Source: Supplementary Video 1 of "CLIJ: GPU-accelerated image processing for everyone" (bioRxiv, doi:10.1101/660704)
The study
The authors built CLIJ, a Fiji plugin that runs image processing operations on graphics processors (GPU), and compare it with the ordinary ImageJ operations run on the CPU.

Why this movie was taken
It is the test data for a multi-step workflow. An early Drosophila embryo expressing histone-RFP, which marks the nuclei, was filmed in 3D by light sheet microscopy for 300 time points. The workflow filters each stack (Difference-of-Gaussian), projects it from 3D to 2D and detects spots to count nuclei. Left: the embryo in grey, with clock (0:00:00 to 1:59:00, read as h:min:s, so about 24 s per frame) and 100 µm scale bar. Middle: 2D projections in magenta, ImageJ above and CLIJ below, both run on a laptop. Right: enlargements of the cyan and yellow boxes; the small dots are presumably the detected spots. Bottom: spot count against time point, filled in as the movie runs (orange ImageJ, blue CLIJ). The projection type and embryo orientation are not stated.

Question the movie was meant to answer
How do the spots detected and counted by the two versions of the workflow compare over the time lapse?

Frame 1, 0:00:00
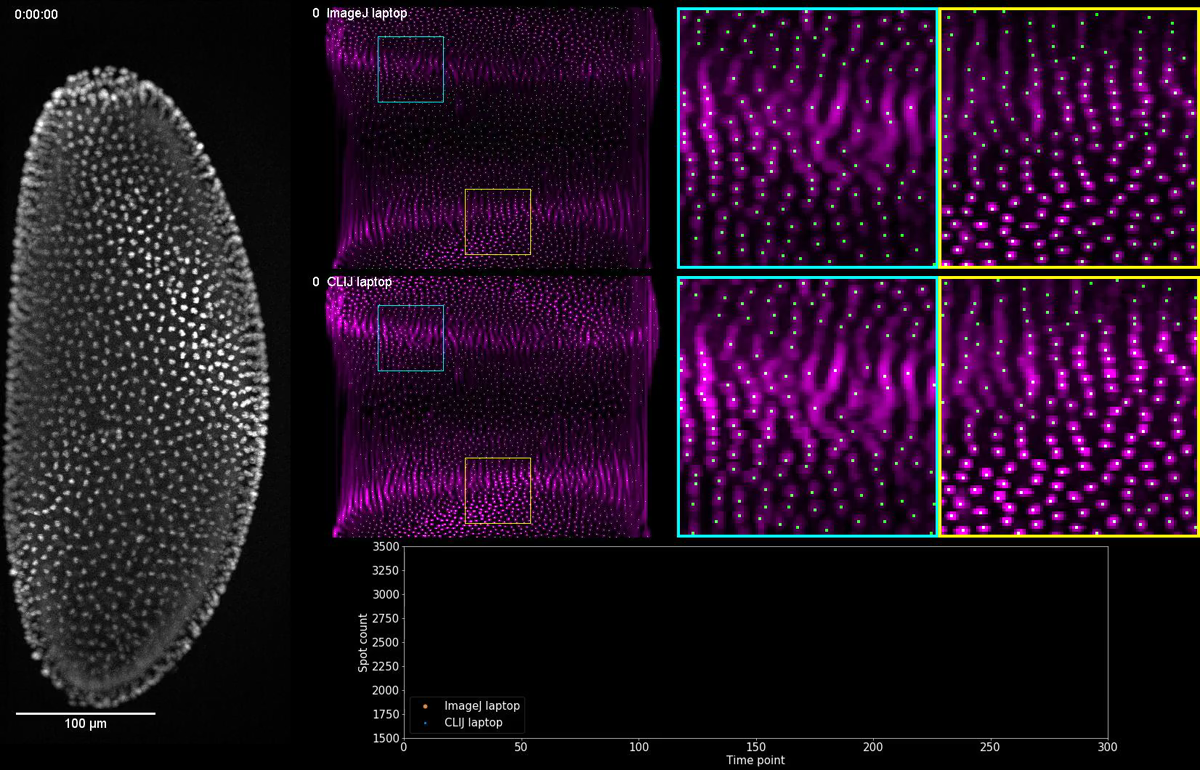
This early Drosophila embryo is at a stage when its nuclei lie in a single layer beneath the surface, around a yolk-filled interior. In this species early nuclei divide without cytokinesis, sharing one cytoplasm, in fast, nearly synchronous cycles driven by maternal Cdk1-cyclin. After cycle 13 the cycle slows, zygotic transcription rises and membranes enclose each nucleus, before gastrulation. Histone-RFP sits in chromatin, so it reports nuclear position and chromatin compaction, but not membranes.

Here the nuclei already cover the cortex from pole to pole, separate and fairly evenly spaced, as expected when microtubule asters and actin hold neighbours apart. Nuclei facing us lie about 9 µm apart, roughly 13 per 1,000 µm². That is half the 26.5 reported just after the last syncytial mitosis (PMC5374399), so cycle 13 is likely. Most nuclei look compact and rounded, without obvious paired daughter plates. Those along the convex flank, probably ventral, are brighter, which could mean condensing chromatin or simply better illumination. Rounded nuclei bulge at one pole and could include pole cells, the germline precursors.

The experiment asks whether ImageJ and CLIJ find the same nuclei as this population changes. Both mark most clear nuclei once; where nuclei are smeared into streaks by the optics or projection, dots are less trustworthy. No counts are plotted yet.

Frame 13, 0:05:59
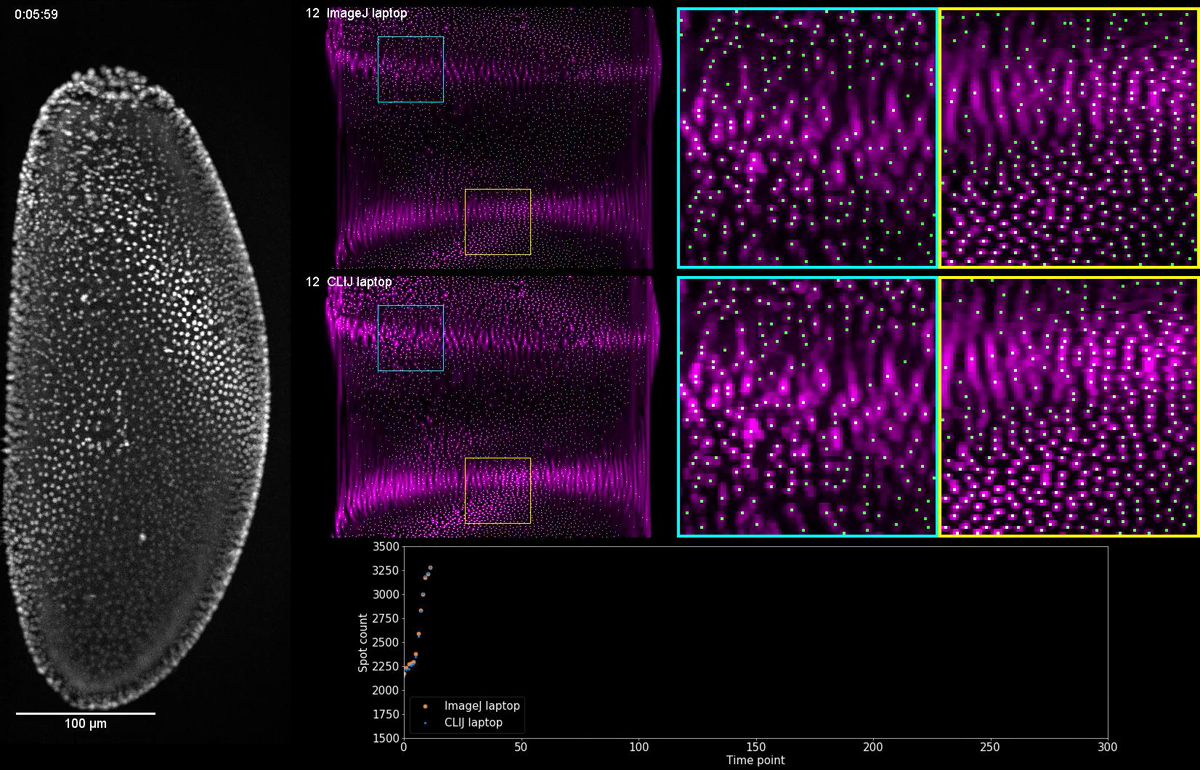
The embryo goes through a mitosis that sweeps from the pole opposite the bulging nuclei toward them in roughly two minutes. Along the middle of the side facing us, chromatin splits near the leading end at about 2.3 minutes and near the far end at about 4.1, a speed of about 3 µm/s. The front is tilted: the convex flank divides up to a minute before the flat one, and the last nuclei to split lie on the flat side beside the bulging pole. In other work, such waves have been attributed to Cdk1 activity spreading through shared cytoplasm, with local APC/C-driven cyclin destruction triggering anaphase, or to mechanical signalling between nuclei (PMC3813724).

The rounded polar nuclei stay large while their neighbours divide, strengthening the case for pole cells, so the wave probably runs anterior to posterior. The flank remains brighter after division, favouring illumination over condensation. A few isolated bright spots might be nuclei that failed to separate.

Both workflows follow the step almost identically, from about 2,200 to 3,270 spots. Mid-embryo nuclei facing us nearly double in number, so the smaller rise in spots probably reflects crowded daughters merging in smeared regions, not nuclei that skipped division.

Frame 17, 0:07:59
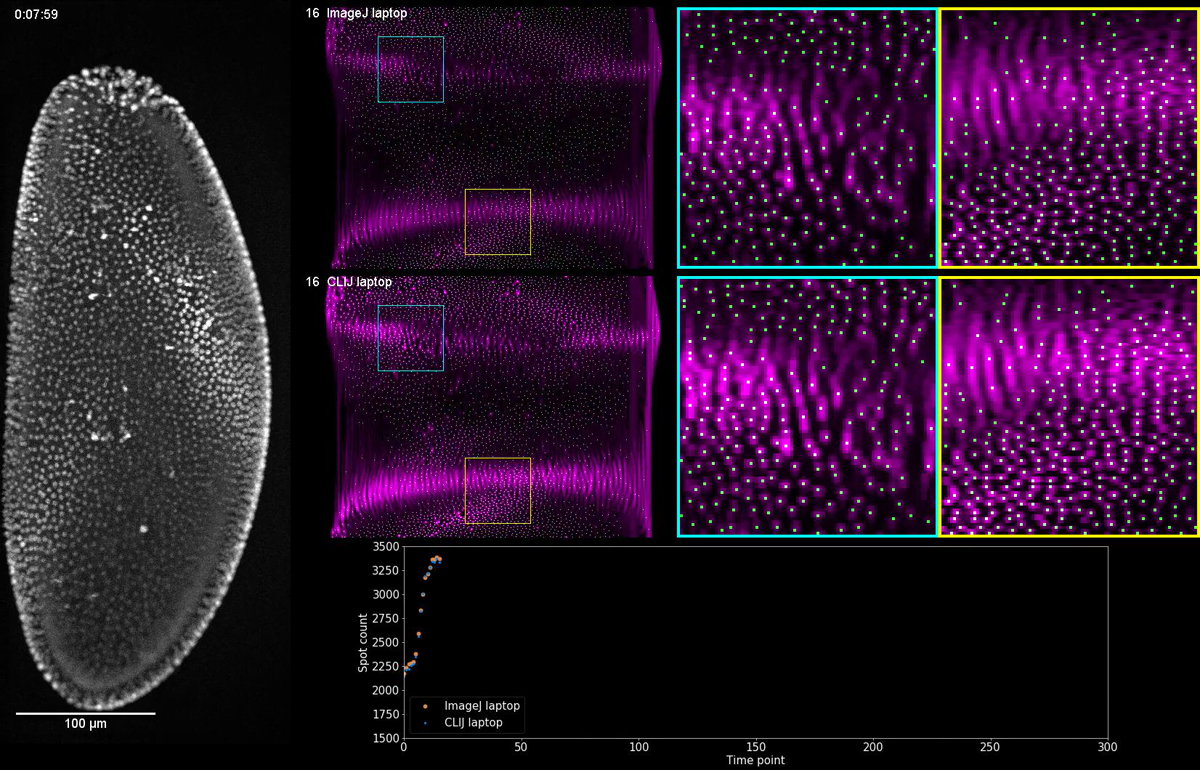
The embryo is leaving mitosis: the daughter nuclei are re-forming and settling into an evenly spaced, denser layer. Their paired arrangement fades as they become dimmer, rounder spots, even near the pole-cell end that divided last. This fits falling Cdk1 activity, which lets chromatin decondense and envelopes re-form, while new asters and actin caps probably push neighbours apart.

The bright flank band has shrunk, fading first toward the pole cells, so condensed chromatin probably added to the illumination difference I favoured earlier. A few mid-embryo and flank nuclei stay compact and very bright among their relaxed neighbours. They may have failed to segregate properly; in other work such nuclei are often dropped into the yolk, but no sinking is visible here. The pole cells look brighter and less regular, perhaps starting their own, separately timed division.

Both counts level off near 3,350, with ImageJ slightly higher, confirming that the wave of division is over.

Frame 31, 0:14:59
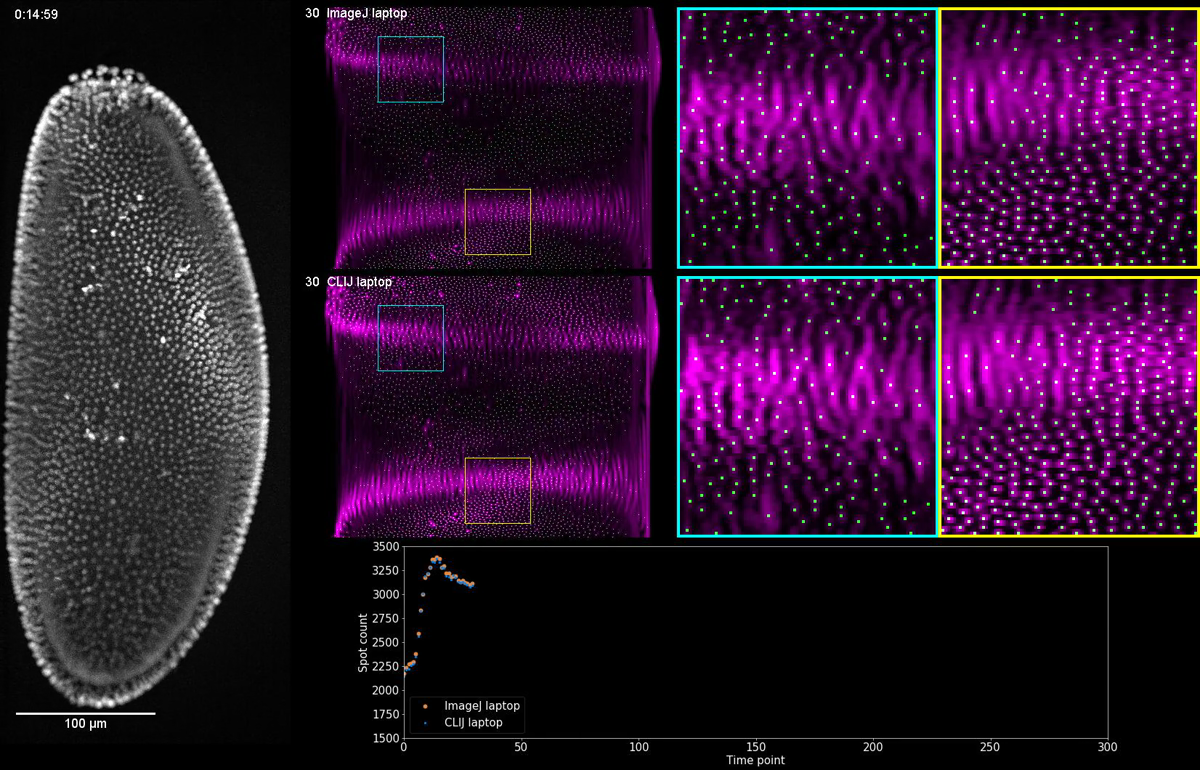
The embryo has settled into interphase: its nuclei stay as one evenly spaced layer and no new division wave crosses it in these seven minutes. Replication and transcription probably fill this pause while Cdk1 activity is low, but histone-RFP reports neither. The pole cells now form a protruding cap of smaller, more separate, rounder nuclei. This fits the end of the division I suspected, although daughters cannot be followed individually.

The spot count peaked rather than levelled off, as I wrote earlier, then fell from about 3,380 to 3,100, quickly at first. Losing roughly 8% of nuclei seems unlikely with no comparable gaps opening in the layer. More probably, decondensing, enlarging nuclei become harder to detect or merge. Several very bright clusters persist, but one isolated bright nucleus has disappeared; it may have sunk into the yolk, which this surface view cannot show.

ImageJ and CLIJ record the same decline, with ImageJ slightly higher, so it does not come from one implementation alone.

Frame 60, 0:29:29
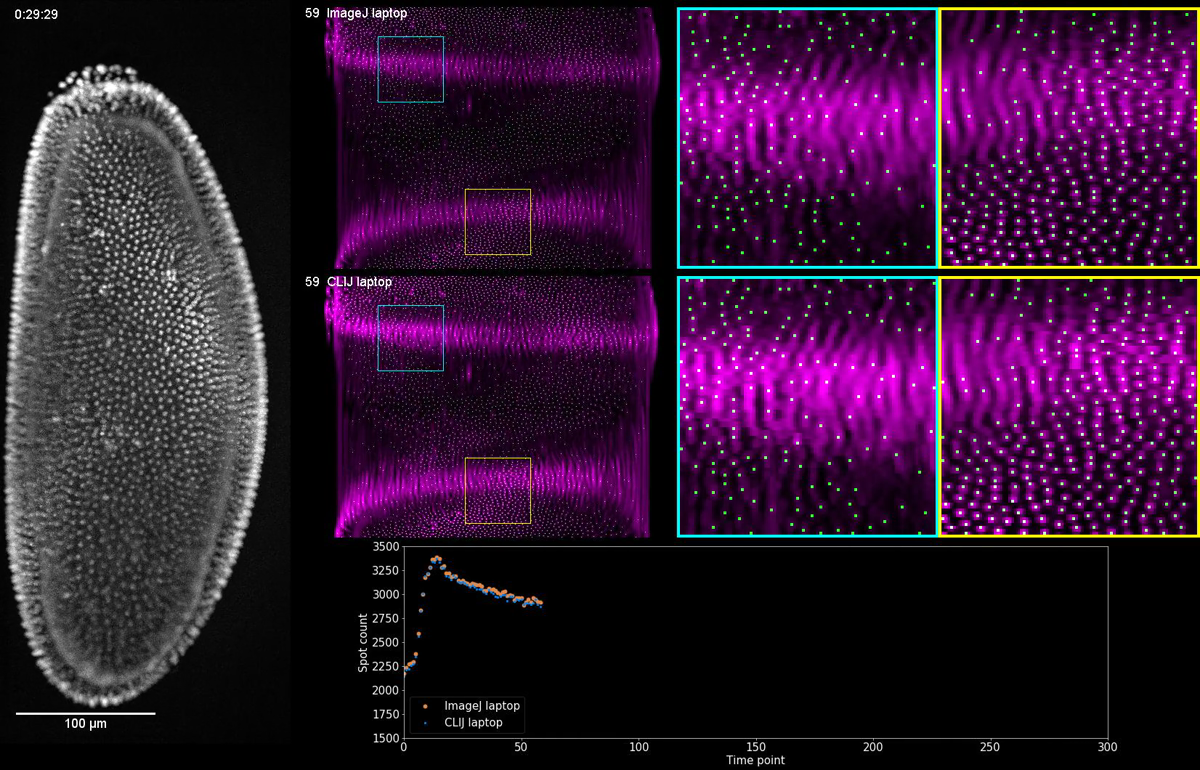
The embryo stays in one long interphase: no second division wave appears, and about 23 minutes have passed since the last one. In other work, cycle 13 interphase is usually shorter than this at 25 °C, so the earlier wave was probably mitosis 13 and this is cycle 14. About 27 nuclei per 1,000 µm² face us, close to the 26.5 reported after that mitosis (PMC5374399). The nuclei in profile now form a thicker, brighter rim, as expected if they are elongating inward while membranes grow between them during cellularization. Histone-RFP cannot show those membranes.

The very bright nuclear clusters become dimmer, larger and blurred rather than simply vanishing, and the layer shows no lasting gaps. From about 0:22 one bright body sits along the inner edge of the profile rim on the flat flank, as if beneath the nuclei. This strengthens the case that damaged nuclei were dropped inward and neighbours closed in; such expulsion is described in other work (PMC13197460). The pole cells spread into a looser cap.

The count drifts slowly from about 3,100 to 2,900. The lost clusters are too few to explain this, so weaker detection probably remains the main cause. ImageJ and CLIJ follow the same decline, with ImageJ slightly higher.

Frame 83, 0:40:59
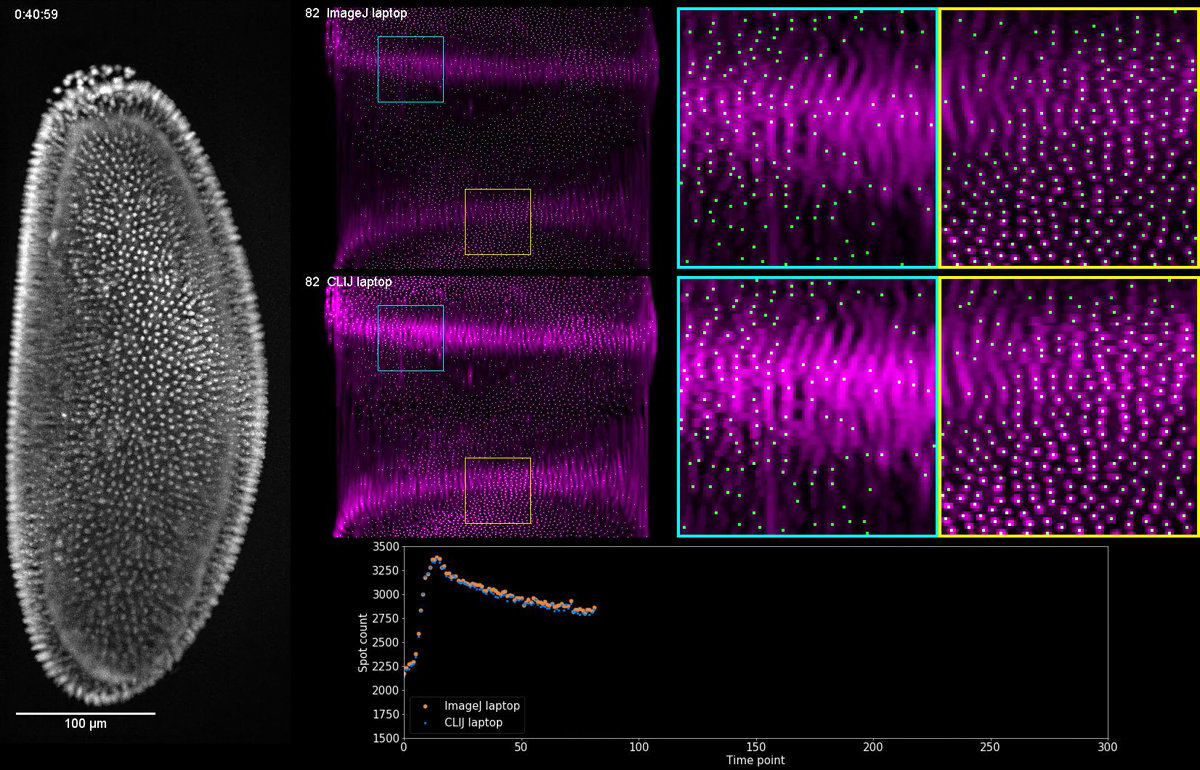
The embryo remains in the same interphase, with no new division wave about 33 minutes after the last one, which strengthens the case for cycle 14. The nuclei in profile look more like radial rods along both flanks, consistent with microtubule-guided elongation as membranes probably advance between them. In other work, this ingression is slow at first and speeds up later, but its depth cannot be read from histone-RFP.

The bright clusters have lost their sharp outlines, but diffuse bright patches remain among the posterior lateral nuclei, and the bright body at the inner edge of the flat flank's rim persists. They probably lie below the focused nuclear layer, which stays regular and free of lasting gaps. The pole cells stay at the posterior tip, a few extending onto its flatter side, and no furrow appears, so gastrulation has not visibly begun.

The count eases from about 2,900 to 2,830, more slowly than before, as expected if nuclear number is stable and detection is levelling off. ImageJ remains slightly higher. Its projection looks dimmer than CLIJ's, as it has since the start, so that difference is not a change in chromatin.

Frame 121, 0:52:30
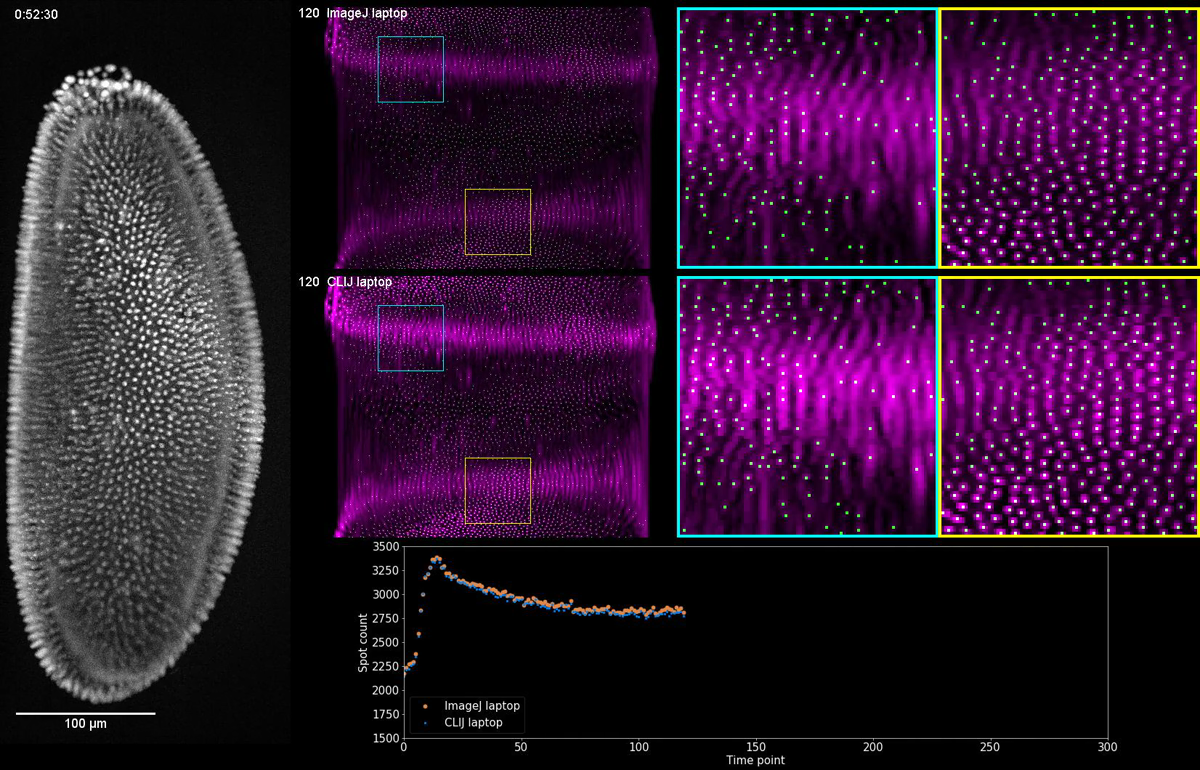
The embryo is still in one long interphase, now about 45 minutes after its last division wave, which fits cycle 14 and a late stage of cellularization. Nuclei in profile remain radial rods packed into a continuous rim, and those facing us keep their neighbours without division or lasting gaps. Towards the convex flank in the posterior half they look somewhat larger and brighter, perhaps from growth and chromatin reorganisation, although better illumination could do the same. Membranes are probably closing beneath the nuclei, but histone-RFP cannot show this.

The pole cells stay as a loose cap at the tip, with no clear dorsal displacement, and no ventral or cephalic furrow is visible, so gastrulation has not visibly begun.

Both counts hold near 2,800 to 2,850, with ImageJ slightly higher. The plateau is real even though the clock shows sampling changing from about 30 to 15 s per point, which stretches the plot. It supports stable nuclear number and detection.

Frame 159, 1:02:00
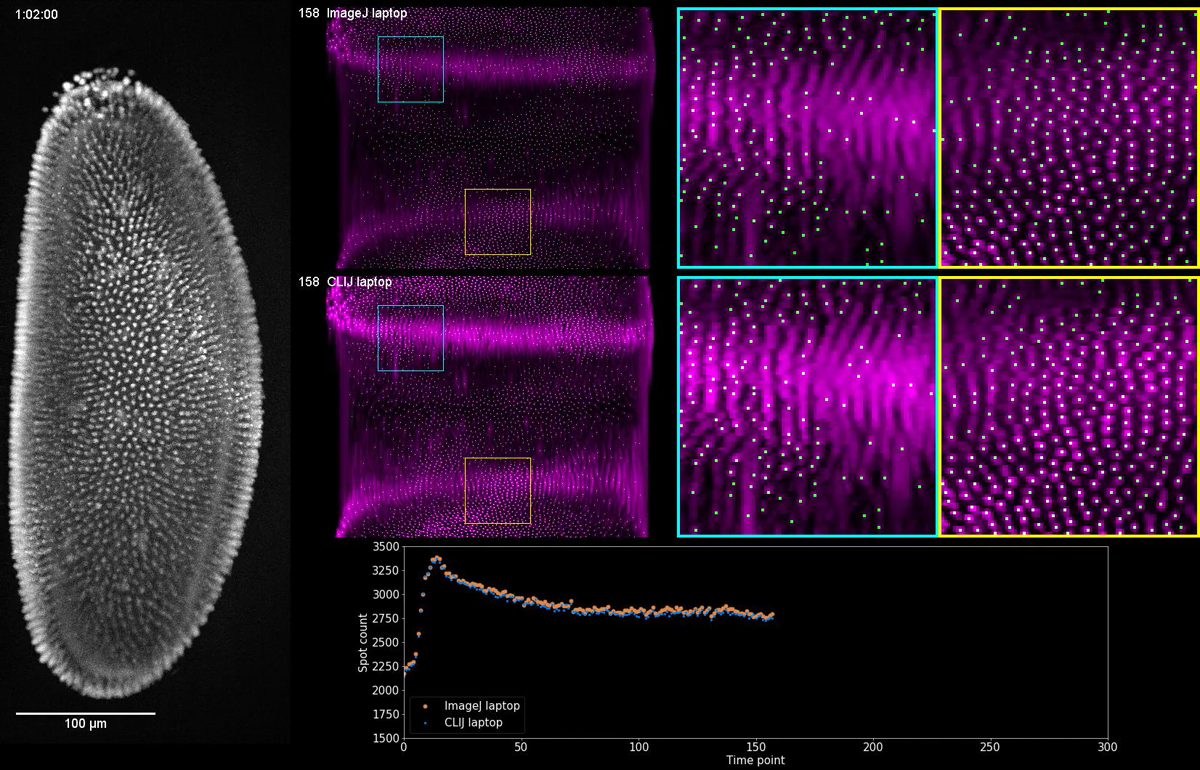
The embryo seems to be reaching the end of cellularization, and its first tissue movements may be starting. About 55 minutes have passed since the last division, close to when gastrulation usually begins at 25 °C. The blastoderm nuclei do not divide, but those in profile form a smoother, tighter rim in which single rods are harder to separate, and nuclei facing us shift gradually as a sheet with their neighbours. Small rearrangements of newly enclosed cells could do this; histone-RFP cannot show whether the membranes have closed.

The pole cells change only a little: their cap opens wider gaps between nuclei, and a few outlying nuclei separate on the flatter, probably dorsal shoulder, where the cap already extended. The cap as a whole has not travelled, so carriage by the posterior midgut region has not visibly begun, and no pocket or furrow is visible. Diffuse bright patches still lie among the posterior lateral nuclei, probably chromatin dropped below the layer earlier.

Both counts hold, then slip from about 2,840 to 2,760 in the last five minutes, ImageJ staying slightly higher. Crowded or tilted nuclei merging is likelier than nuclear loss.

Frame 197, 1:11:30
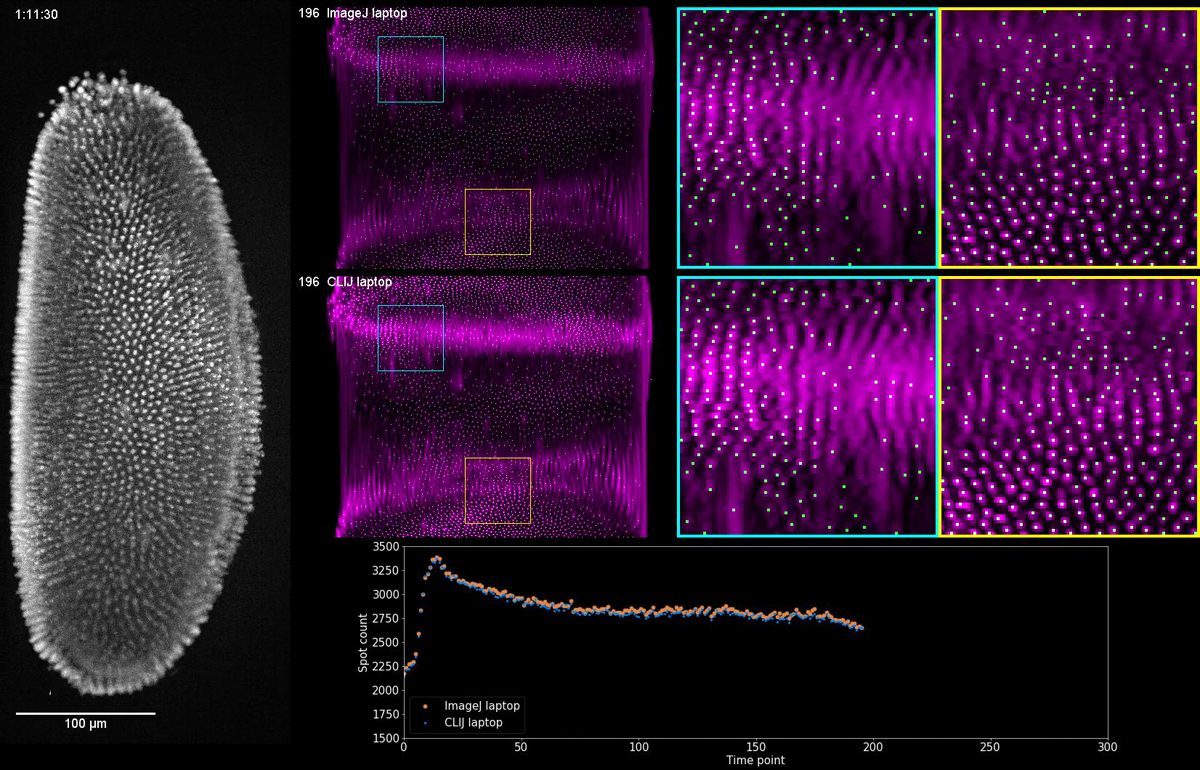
The embryo is beginning gastrulation: the tissue along the middle of its convex flank has started to reshape, probably as the ventral furrow forms. The nuclei there held their regular rim until about 1:08, then lost alignment within two to three minutes, leaving a ragged edge and a blurred strip. Nuclei farther around the flank stay distinct and ordered. A long, narrow domain changing about 64 minutes after the last division supports calling this side ventral. In other work, Twist and Snail, acting partly through Fog and Rho signalling, drive apical myosin contraction in presumptive mesoderm; its nuclei sink as the cells lengthen and fold inward. Here myosin and membranes are unlabelled, and no open groove is clear yet.

The pole cells stay near the tip, leaning toward the presumed dorsal side, so their carriage remains unconfirmed.

Both counts hold near 2,780, then fall together to about 2,650 as the strip blurs. Overlapping or buried nuclei explain this better than cell death.

